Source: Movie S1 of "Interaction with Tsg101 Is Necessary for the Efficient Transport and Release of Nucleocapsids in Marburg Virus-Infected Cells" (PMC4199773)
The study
Marburg virus nucleoprotein (NP), which coats the viral genome, carries a short PSAP motif known from earlier work to bind the host ESCRT protein Tsg101. The authors made a recombinant virus with this motif mutated (PSAPmut) and compare it with recombinant wild-type virus (WT) at several steps of virus assembly.

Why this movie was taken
It is part of the live-cell comparison of nucleocapsids in the two infections. Human hepatoma Huh-7 cells were infected with WT (left panel) or PSAPmut (right panel) virus and transfected with VP30-GFP, a fluorescent viral protein that labels nucleocapsids; the signal is shown in grey. WT was filmed at 43 h and PSAPmut at 28 h after infection. Red circles were added by the authors around selected nucleocapsids. The caption gives one frame per second for 2 min; this file has 72 frames and its clock runs from 0 to 1 min 58 s, so about 1.7 s per frame. Scale bar 10 µm.

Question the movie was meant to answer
How do nucleocapsids behave over time in cells infected with each virus, and does this depend on where they are in the cell?

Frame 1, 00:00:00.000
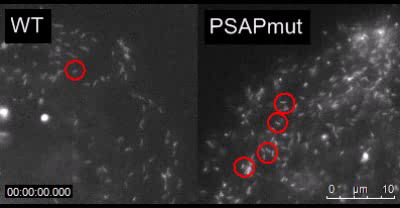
Marburg virus has packed its RNA genome into helical nucleocapsids in both cells: NP coats the RNA, and VP30, VP35, VP24 and the polymerase L associate with it. VP30-GFP marks these as short rods, many about 1 µm long, close to the roughly 0.9 µm expected for single nucleocapsids [PMC6923871]. From other work, nucleocapsids mature in perinuclear inclusion bodies, leave them and travel on actin to the plasma membrane, where VP40 helps envelop them, often at filopodia. Tsg101, an ESCRT-I protein, can be recruited through NP's PSAP motif. The experiment asks whether losing that motif alters nucleocapsid movement, and whether any defect is confined to one region of the cell.

Both viruses have already produced abundant separate rods, so the mutation does not prevent nucleocapsid formation. WT rods are scattered, with loose groups and rows; the large round bright bodies are probably inclusions or VP30-GFP aggregates. PSAPmut rods crowd the cell interior, some overlapping or joined into longer streaks, and thin out toward what is probably the cell margin. The circled PSAPmut rods lie in this thinner outer zone, roughly 5-6 µm inside the outermost rods; the circled WT rod sits at a similar depth. Infection times and probably VP30-GFP levels differ, so density alone cannot be attributed to the mutation. A single frame cannot yet show which rods are moving.

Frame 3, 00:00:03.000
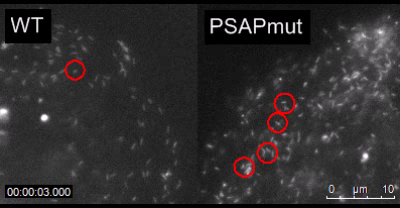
Many WT nucleocapsids are already moving. Over 3 s, several rods change position or angle and the row in the middle of the WT field breaks up, while the large round bodies stay put, so this is not drift of the whole cell. One rod below those bodies appears to glide about one rod length (roughly 1 µm, or 0.3 µm/s) while turning from level to oblique. That is fast for a particle this size drifting through crowded cytoplasm, and fits the actin-driven transport known from other work, though three frames cannot prove it. Rods that vanish may simply have left focus. The circled WT rod hardly moves, so mobility is not uniform.

The PSAPmut cell is also mixed: rods in its crowded interior rearrange, so losing PSAP has not abolished movement, but the circled rods near the probable cell margin keep their places and angles. They may be tethered or awaiting envelopment, but 3 s is too short to tell arrest from a pause.

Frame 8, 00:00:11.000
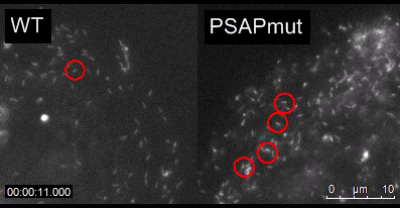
WT nucleocapsids are being carried along directed paths right out to the cell's edge. Between 3 and 11 s, about a third of the rods I can follow in the outer 6 µm of the WT cell move more than 1 µm; one runs 2.4 µm almost straight, parallel to the margin, at 0.29 µm/s. That is within the 0.1-0.5 µm/s reported for filovirus nucleocapsids [PMC6923871], which other work shows are pushed by actin polymerising at one end [PMC12886712]. In the same outer zone of the PSAPmut cell almost none moves that far: rods jiggle, turn and reshuffle in place. Deeper in that cell about one in seven does, mostly by 1-1.5 µm. Position already seems to matter in PSAPmut but not in WT.

Some nucleocapsids in both cells look held rather than briefly paused. The circled WT rod and the upper two circled PSAPmut rods stay within about 0.2 µm for 11 s, time enough to travel about 3 µm, so they are probably anchored to cortical actin, membrane or VP40. In the third circle rods change arrangement slightly, and the lowest cluster stays together. WT has held material at its margin too: one group keeps its place while its rods draw into a nearly continuous curved line. A single held WT rod cannot show whether PSAP loss makes arrest more common.

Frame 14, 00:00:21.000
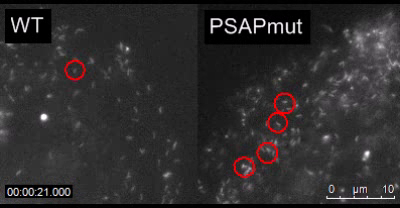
Nucleocapsids inside the PSAPmut cell are still being transported, so losing Tsg101's docking site has not stopped movement there. Beside one bright round body, probably an inclusion or aggregate, a rod draws away by about 1.5 µm over roughly 8 s (about 0.2 µm/s) while the body stays put. This could be release from an inclusion, but the rod may only have been passing. A nearby rod runs 2.4 µm at 0.29 µm/s, turns steeper, then stays almost in place for several seconds, as if a motile particle had been caught or lost its propulsion. In the outer 6 µm of this cell, by contrast, no rod I can follow between 11 and 21 s moves even 1 µm.

The upper two circled PSAPmut rods have kept their places for 21 s, the second turning by about 20 degrees, which favours tethering, though release remains possible. The lowest cluster reshapes without dispersing.

WT rods keep making long runs in the outer zone that is still in PSAPmut. The rod running parallel to the margin has now covered about 6.5 µm in 21 s, so its motor has not stalled near the membrane. The circled WT rod remains at about the same brightness, turned steeper, and the curved row loosens into separate rods, so that alignment was transient.

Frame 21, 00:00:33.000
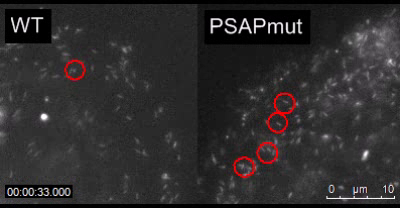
The PSAPmut cell is separating into mobile and held nucleocapsid populations, and they differ in location. Deeper inside, rods still run, the best covering 2.6 µm in 8 s at about 0.3 µm/s; in the outer 6 µm none I can follow between 21 and 33 s goes beyond about 1.2 µm. Its upper two circled rods keep their places through 33 s, time for a rod moving steadily at 0.2-0.3 µm/s to cover 7-10 µm, although a second rod that shared the top circle has almost faded. A pause becomes less likely and anchoring to cortical actin, VP40 or membrane more so, though why they are held, and whether PSAP loss is the cause, remains open. In the lowest circle, the compact cluster loosens into dimmer, separable rods by about 29 s without leaving, so its members are confined but not rigidly locked together. A small group of parallel rods near the circled ones largely stays together, so holding extends beyond the selected rods.

WT rods travel in every region. About a third move more than 1 µm in this interval, in the outer zone and deeper alike, and the rod that has run beside the margin since the start is now about 9 µm from where it began. The circled WT rod keeps its place while another rod passes through the circle at about 26 s, so held and moving WT nucleocapsids sit side by side.

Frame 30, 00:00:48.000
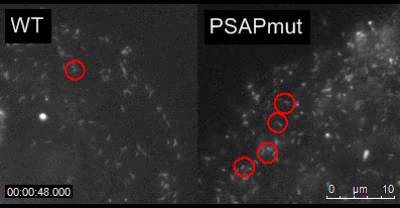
WT nucleocapsids keep travelling at the cell's outer region. More than a third of those I can follow there move over 1 µm between 33 and 48 s, one by 3.5 µm at 0.23 µm/s. Several rods string out end to end along what is probably the WT margin between about 36 and 46 s, and the row has shifted and thinned by 48 s. Rods following one another along a shared cortical actin track would look like this, though rods arriving independently beneath a curved membrane could too. The circled WT rod is still within about 0.2 µm of where it began, with similar brightness and a changing angle, so it is probably the original, held but able to pivot.

In the PSAPmut cell, the upper two circled rods have shifted by less than half a micrometre, strengthening the case for tethering. The third group brightens from about 38 s, probably as rods gather or come into focus, and remains confined. Rods farther out still rearrange, but by no more than about 1.5 µm.

Deeper in that cell, one rod runs 3.5 µm at about 0.26 µm/s and others briefly align into a streak at about 38 s, while a branched cluster and a compact bright spot beside it, in place since about 10 s, persist throughout. Holding is therefore not exclusively peripheral. The interior's growing haze may be focus drift or bleaching, so fewer distinct rods there need not mean fewer nucleocapsids.

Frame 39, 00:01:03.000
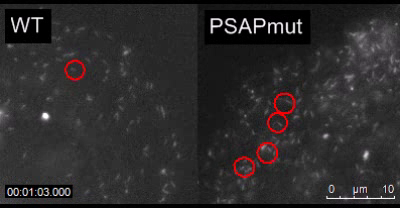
Nucleocapsids in the outer zone of the PSAPmut cell remain trapped while some deeper inside keep travelling. The upper two circled rods have crept only about 0.5 and 0.3 µm by 63 s, the top one tilting by some 30 degrees, when steady transport at 0.2-0.3 µm/s would have carried them 13-19 µm. They are not perfectly rigid, but a flexible anchor fits better than slow travel. The lower two groups change shape and brightness but stay confined, as if their members share a patch of cortex or membrane while still able to pivot.

Deeper in, a bright elongated rod or pair gives way to several oblique rods within about 5-8 s, while the compact branched cluster beside them reshapes without leaving. Distinct rods reappear in the inner haze by 63 s, supporting focus change over nucleocapsid loss.

The WT margin row breaks up after about 53 s, so it was a transient procession or alignment. WT runs continue, the longest covering more than 4 µm in 13 s at about 0.3 µm/s close to the margin. The circled WT rod holds its place for about 60 s; then the signal dims and reappears roughly 0.4-0.5 µm away, so it may have slipped or tilted, or another rod may have taken its place. The large WT body has crept only a few tenths of a micrometre, so neighbouring rods' larger displacements still imply transport of their own.

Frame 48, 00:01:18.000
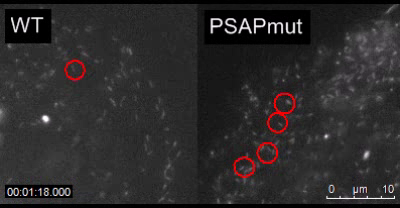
WT nucleocapsids are at their most mobile so far: more than four in ten of those I can follow move over 1 µm between 63 and 78 s, both near the margin and deeper in, with runs of up to 3.6 µm at 0.2-0.3 µm/s. They also form ordered rows again. To the right of the circle, a compact group seen near 68 s gives way by 76 s to an oblique row of separate rods, already loosening at 78 s. Toward the probable margin, rods draw into a wavy, nearly continuous chain by 78 s. Neither row repeats the earlier margin row's position, so a guide such as an actin bundle or a membrane edge may be local and short-lived, and no guide is labelled here. A rod or its successor stays in the WT circle throughout, changing angle, so WT also has locally held rods.

In the PSAPmut cell, the circled groups remain confined to 78 s. The top circled rod has crept about 0.6-0.7 µm from its start and brightened, perhaps by tilting into focus or overlapping a second rod; the second rod has shifted only about 0.3 µm. Elsewhere in the outer zone nothing I can follow goes beyond about 1.5 µm. Crowded interior rods change arrangement and become individually clearer, probably helped by focus, and one runs 2.7 µm at 0.2 µm/s, so transport there is rarer than in WT but real.

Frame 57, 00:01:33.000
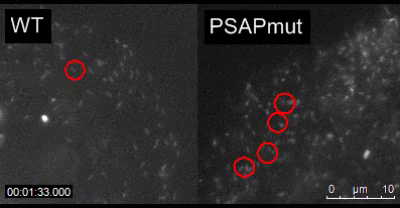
Nucleocapsids deep in the PSAPmut cell keep regrouping. Between about 83 and 89 s, rods beside the crowd come to outline an arc roughly 3-4 µm across, which is breaking up by 93 s. The arc passes through the compact bright spot that has kept its place since about 10 s, so rods may be gathering around something fixed, such as an anchored cluster or an unlabelled organelle, though chance crowding is possible. Other interior rods still run, one by 2.6 µm.

The second circled PSAPmut rod stays in place to 93 s, still consistent with tethering, but pivots or is crossed by another rod from about 90 s. The top circle is less certain: a second rod joins at about 83 s, making a bent shape, and by 93 s the signal lies against the ring, close to 1 µm from where the first rod began. The lower groups stay confined, but the third dims, through focus or bleaching. A small bright round body nearby also begins to dim and broaden. Rods in the outer zone still go no farther than about 1.2 µm.

WT rods remain mobile, with runs of up to 4 µm at about 0.27 µm/s: their wavy chain near the margin splits into separate rods and small groups, and a hairpin alignment forms near 86 s and is gone by 89 s. Rods occupy any guiding structure only briefly.

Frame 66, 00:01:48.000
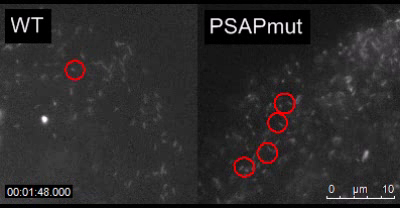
WT nucleocapsids are still making runs near the membrane, about a third of those in the outer 6 µm moving over 1 µm between 93 and 108 s and the longest covering 3.3 µm at 0.22 µm/s. Others form connected rows again, to the right of the circle. From about 100 s scattered rods join into a hooked line, and by 108 s a second, branching chain lies beside it. These chains run in from a small bright group at the margin that has stayed there since the start, and lie a few micrometres from the earlier oblique row, so they point to a local gathering place and not to one persistent track. The circled area still holds a faint rod that changes angle.

Deep in the PSAPmut cell, the compact bright spot has now held its place for almost 100 s, while its neighbours change from separate rods into an oblique streak; it is probably an anchored cluster. The small round body seen from the beginning spreads after 93 s into a hazy patch nearly 2 µm across, about 1 µm from its old place, then rounds up and dims. A larger bright body stays sharp, so a whole-field focus shift is unlikely; this one may have tilted out of focus, moved or loosened.

The second circled PSAPmut rod still holds position, back at its earlier angle by 103 s. In the top circle the earlier signal gives way by about 100 s to different rods, so one held particle has probably left or been replaced. The lower groups stay confined though faint.

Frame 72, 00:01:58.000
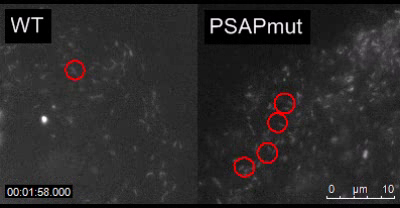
WT nucleocapsids are still exchanging places and sharing paths as the movie ends. One near the margin runs almost 4 µm in 10 s (about 0.4 µm/s), among the fastest seen. The chains to the right of the circle break into separate rods within about 3-5 s. Below them, two rods swing into line end to end by about 113 s and form a nearly continuous line roughly 2 µm long by 118 s, perhaps on a shared guide. The circled WT signal changes from nearly a dot to an elongated oblique shape, as expected if a held rod tilts through the focal plane, though a newcomer could do the same.

In the PSAPmut cell, interior rods still rearrange around the persistent bright cluster, one running 2 µm, while in the outer 6 µm almost nothing moves a micrometre. The second circled rod is the clearest case: in almost 2 min it has shifted only about 0.4 µm, against the 20-35 µm that steady transport would give. The top circle now holds different rods. Stable retention in the outer zone, with rarer and shorter transport deeper inside, is the pattern this cell has shown throughout. One possible explanation is that the PSAP-Tsg101 link helps rods engage or keep moving on cortical actin; another is tighter capture by VP40 or membrane. This pair of cells, filmed at different infection times and with held WT rods too, cannot decide.

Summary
Marburg nucleocapsids, the NP-coated genomes marked by VP30-GFP, are known from other work to leave inclusions, travel on actin and reach VP40-rich membrane for envelopment. Both cells start with abundant separate rods about 1 µm long, so PSAP loss does not block nucleocapsid formation.

WT rods make long, fairly straight runs throughout the cell, including beside the margin: one covers about 11 µm in 45 s, and runs average about 0.25 µm/s, within the published 0.1-0.5 µm/s [PMC6923871]. They line up and separate again near the margin (36-46, 78 s) and right of the circle (76, 100-108 s). Some WT material is held: the circled rod stays put for about 60 s, and small groups persist at the margin.

PSAPmut rods in the crowded interior also run, at about 0.2 µm/s, but more rarely and usually only 2-4 µm. In the outer 6 µm they jiggle, turn or creep. The second circled rod shifts only about 0.4 µm in 118 s; the top one creeps about 0.7 µm by 75 s and is replaced by about 100 s; the lower groups reshape within confined areas. Both circled and uncircled signals fade, probably through bleaching and focus.

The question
Answered for these two cells, though not for the cause. WT nucleocapsids are mobile wherever they are: in the outer 6 µm about 43% of followed rods travel more than 2 µm, and about 31% deeper in. In the PSAPmut cell it depends on position: about 8% travel that far in the outer 6 µm and about 14% deeper, where crowding makes following less reliable. Straight runs of over 1 µm in about 7 s show it more sharply: 14% of observations in the WT outer zone, 0.3% in the PSAPmut outer zone and about 5% in its interior. The rule is not absolute, since WT has held rods and PSAPmut has held interior clusters. PSAP loss may therefore weaken movement mainly at the cell's periphery, but one cell each, inferred cell edges and different infection times (43 and 28 h) leave causation open.

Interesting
1. WT runs show no net outward flow: of 87 rods travelling over 2 µm, similar numbers move toward the edge, away from it and along it. Nucleocapsids may patrol the cortex until they meet a budding site. Rows form in changing places, and I found no sign that routes are reused, so long-lived tracks are not needed. Imaging labelled actin and VP40 together would test it.

2. Held rods can pivot without leaving: the second circled PSAPmut rod turns and, after about 90-100 s, returns to its earlier angle in the same place. One end may be attached to cortex or VP40. I have moderate confidence, since a crossing rod could mimic the turn. Fast 3D or TIRF imaging with labelled VP40 would show whether one end is fixed.

3. A compact PSAPmut spot stays put from about 10 s to the end while rods form an arc around it at 83-89 s, and a round body present from the start spreads and dims after 93 s. These may be small inclusions, the second one loosening or leaving focus. I have low confidence. Labelled NP with endosomal markers, followed by correlative electron microscopy, would separate these possibilities.

